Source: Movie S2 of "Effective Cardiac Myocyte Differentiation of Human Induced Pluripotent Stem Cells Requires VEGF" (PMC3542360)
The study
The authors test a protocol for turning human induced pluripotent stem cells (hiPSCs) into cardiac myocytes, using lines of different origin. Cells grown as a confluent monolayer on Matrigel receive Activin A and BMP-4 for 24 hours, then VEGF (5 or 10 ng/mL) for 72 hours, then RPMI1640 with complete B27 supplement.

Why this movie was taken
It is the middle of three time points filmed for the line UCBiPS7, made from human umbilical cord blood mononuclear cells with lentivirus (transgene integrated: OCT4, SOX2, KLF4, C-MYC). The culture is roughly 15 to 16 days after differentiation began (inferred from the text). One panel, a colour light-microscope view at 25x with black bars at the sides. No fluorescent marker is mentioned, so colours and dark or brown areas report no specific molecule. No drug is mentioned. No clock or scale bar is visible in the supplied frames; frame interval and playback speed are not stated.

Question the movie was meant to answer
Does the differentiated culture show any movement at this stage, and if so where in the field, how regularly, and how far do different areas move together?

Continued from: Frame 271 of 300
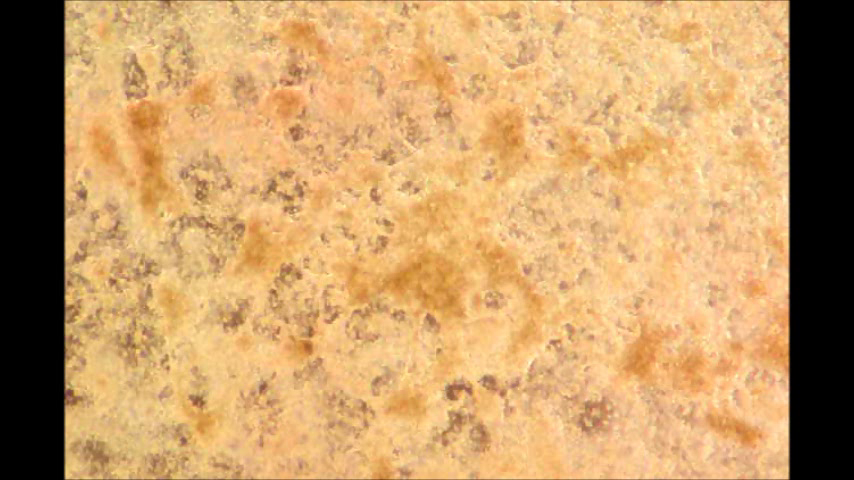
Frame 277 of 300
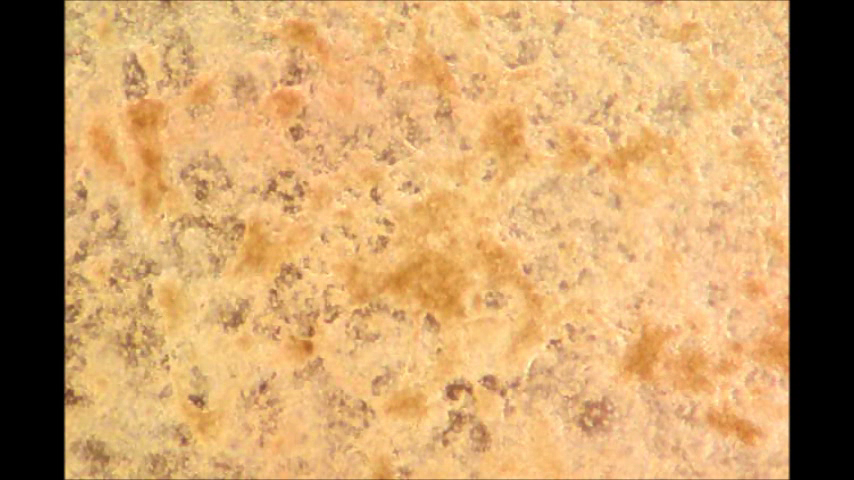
The strand relaxes while the far side of the sheet contracts. The strand's foot and the granular arc beside it return most of the way to rest by frame 277, as they did about 18 frames into the earlier beats. At the same time, the bar-shaped patch and its neighbours go from half to full shortening, and the central domain and the streak beyond it stay contracted.

The sheet therefore contains relaxing and contracting areas in the same moment, because excitation reached them at different times. This spread weakens the combined pull of the sheet, since early areas can be stretched by later ones. Each area probably runs its own calcium transient once triggered, with its start set by when the impulse arrives.

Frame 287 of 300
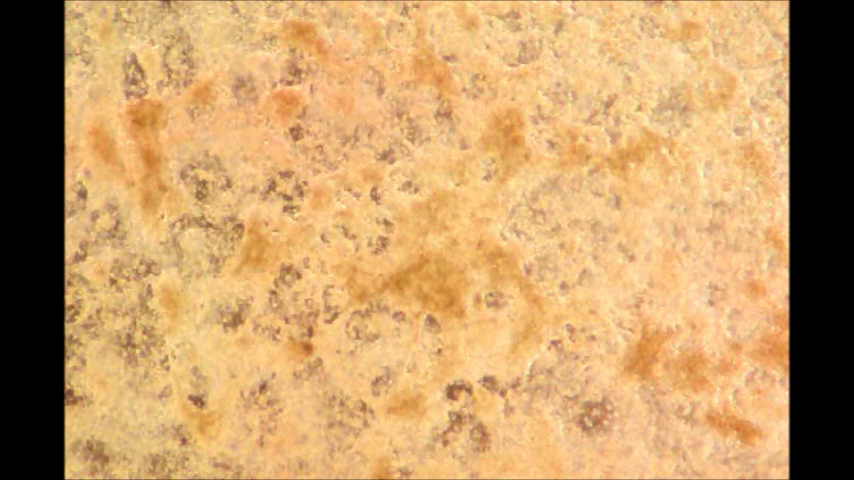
The centre of the sheet releases its third contraction. The streak of dense patches beyond the centre relaxes at about frame 282. The central domain holds until about then and recoils rapidly around frame 286, with the wedge-shaped patch, the ring of granule-laden cells and the compact spot all moving back. The compact spot lags slightly. The strand is near rest, and the bar-shaped patch and its neighbours are still contracted at frame 287.

The central domain has again stayed shortened for roughly 19 frames, although the pause before this beat was shorter. Its contraction time is therefore set mainly by the myocytes' own action potential and calcium handling and changes little with this difference in cycle length. Relaxation once more follows the sequence of activation from strand to centre, with the bar-shaped patch still to let go.

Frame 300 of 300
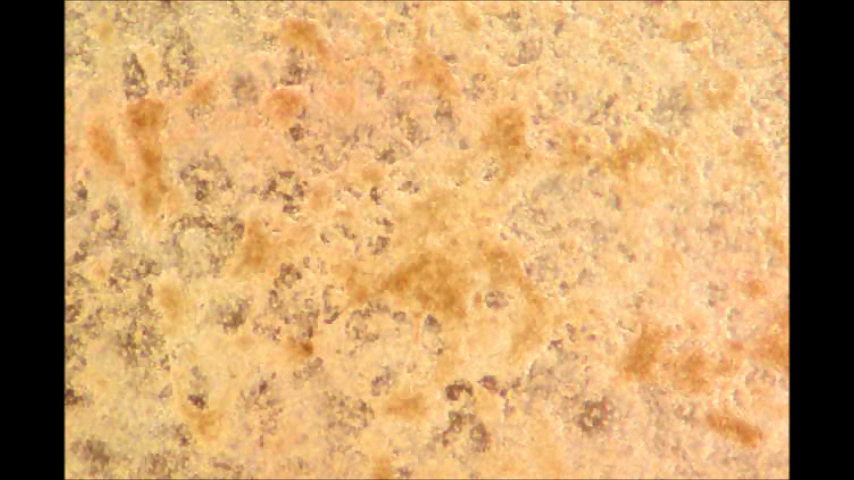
The sheet completes its third relaxation and ends the movie close to rest. The bar-shaped patch and its neighbours, the last area still contracted, pass halfway at about frames 290 to 291. The central domain and the strand keep only a small residue, about a tenth to a fifth of their shortening, much like the slow tail after the earlier beats. No fourth contraction begins.

At this stage the movie shows three complete beats of a working, coupled sheet. Strand, centre and far patches contract once each per beat, in the same order and with nearly the same delays, at intervals of about 129 and 102 frames. A slow pacemaker in or near the strand, or just outside the view, probably drives the rest through gap junctions. Calcium or voltage imaging would be needed to locate it and to separate conducted excitation from mechanical triggering.

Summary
Two weeks after mesoderm induction, this cord-blood iPS culture is a confluent, uneven sheet that beats slowly. Three complete beats occur. Each starts in the dense strand near the left edge, at about frames 24, 153 and 255, when the strand's ends draw together by roughly 4%. About ten or eleven frames later (frames 35, 163 and 266) a broad central domain converges on the large dense patch. A streak of patches beyond it follows, and then the bar-shaped patch and its neighbours farthest from the strand (about frames 42, 169 and 273). Strand and centre each stay shortened for about 17 to 19 frames, recoil quickly, and settle through a slow tail; the far bar-shaped patch lets go last. Between beats the sheet is mechanically still. The movement converges locally and reverses fully, which fits myocyte contraction and not drift, crawling or growth. Calcium-triggered actin–myosin shortening, spread by gap junctions and dragging attached non-contractile cells, is the likely mechanism, but none of these steps is imaged.

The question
Yes, the culture moves, over most of the field, although the displacements are small. The strand leads, the centre makes the widest movement, and the far patches follow. The two intervals between beats are about 129 and 102 frames, so the rhythm is slow and varies by about a fifth; three beats cannot define its regularity, and without a frame interval no rate can be given. Movement is coordinated one-to-one between areas: all of them contract in every beat, in the same order, with delays that change by only a frame or two even when the interval shortens. It is not simultaneous, since the strand is already relaxing when the far patches contract. Within the central domain, cells start within a few frames of each other.

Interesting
First, activity advances in steps. The central domain fires almost as one, but the gap between strand and centre is long. A narrow or sparse bridge of myocytes, weak gap junctions or intervening fibroblast-like cells could hold up the impulse; neonatal rat heart cultures rich in non-conducting cells conduct through branching myocyte networks [PMC6438583]. I am confident of the delays but not of their cause. Voltage imaging followed by connexin 43 and α-actinin staining of the same field would test this.

Second, the strand moves first in all three beats, so it may hold the pacemaker. The impulse could also enter from outside the view, and in other hiPSC-myocyte sheets the order of contraction need not match the order of excitation [PMC7511828]. Wider-field calcium or voltage imaging, pacing at the centre, and cutting the tissue between strand and centre would separate these.

Third, the coarse granules in rings and clusters ride along with the beats and return to the same places. They could be lipid, lysosomes, dying cells or attached debris, and they are probably passive markers. Lipid and lysosome dyes, a viability stain and electrical pacing with troponin T staining would show which cells pull and which are dragged.

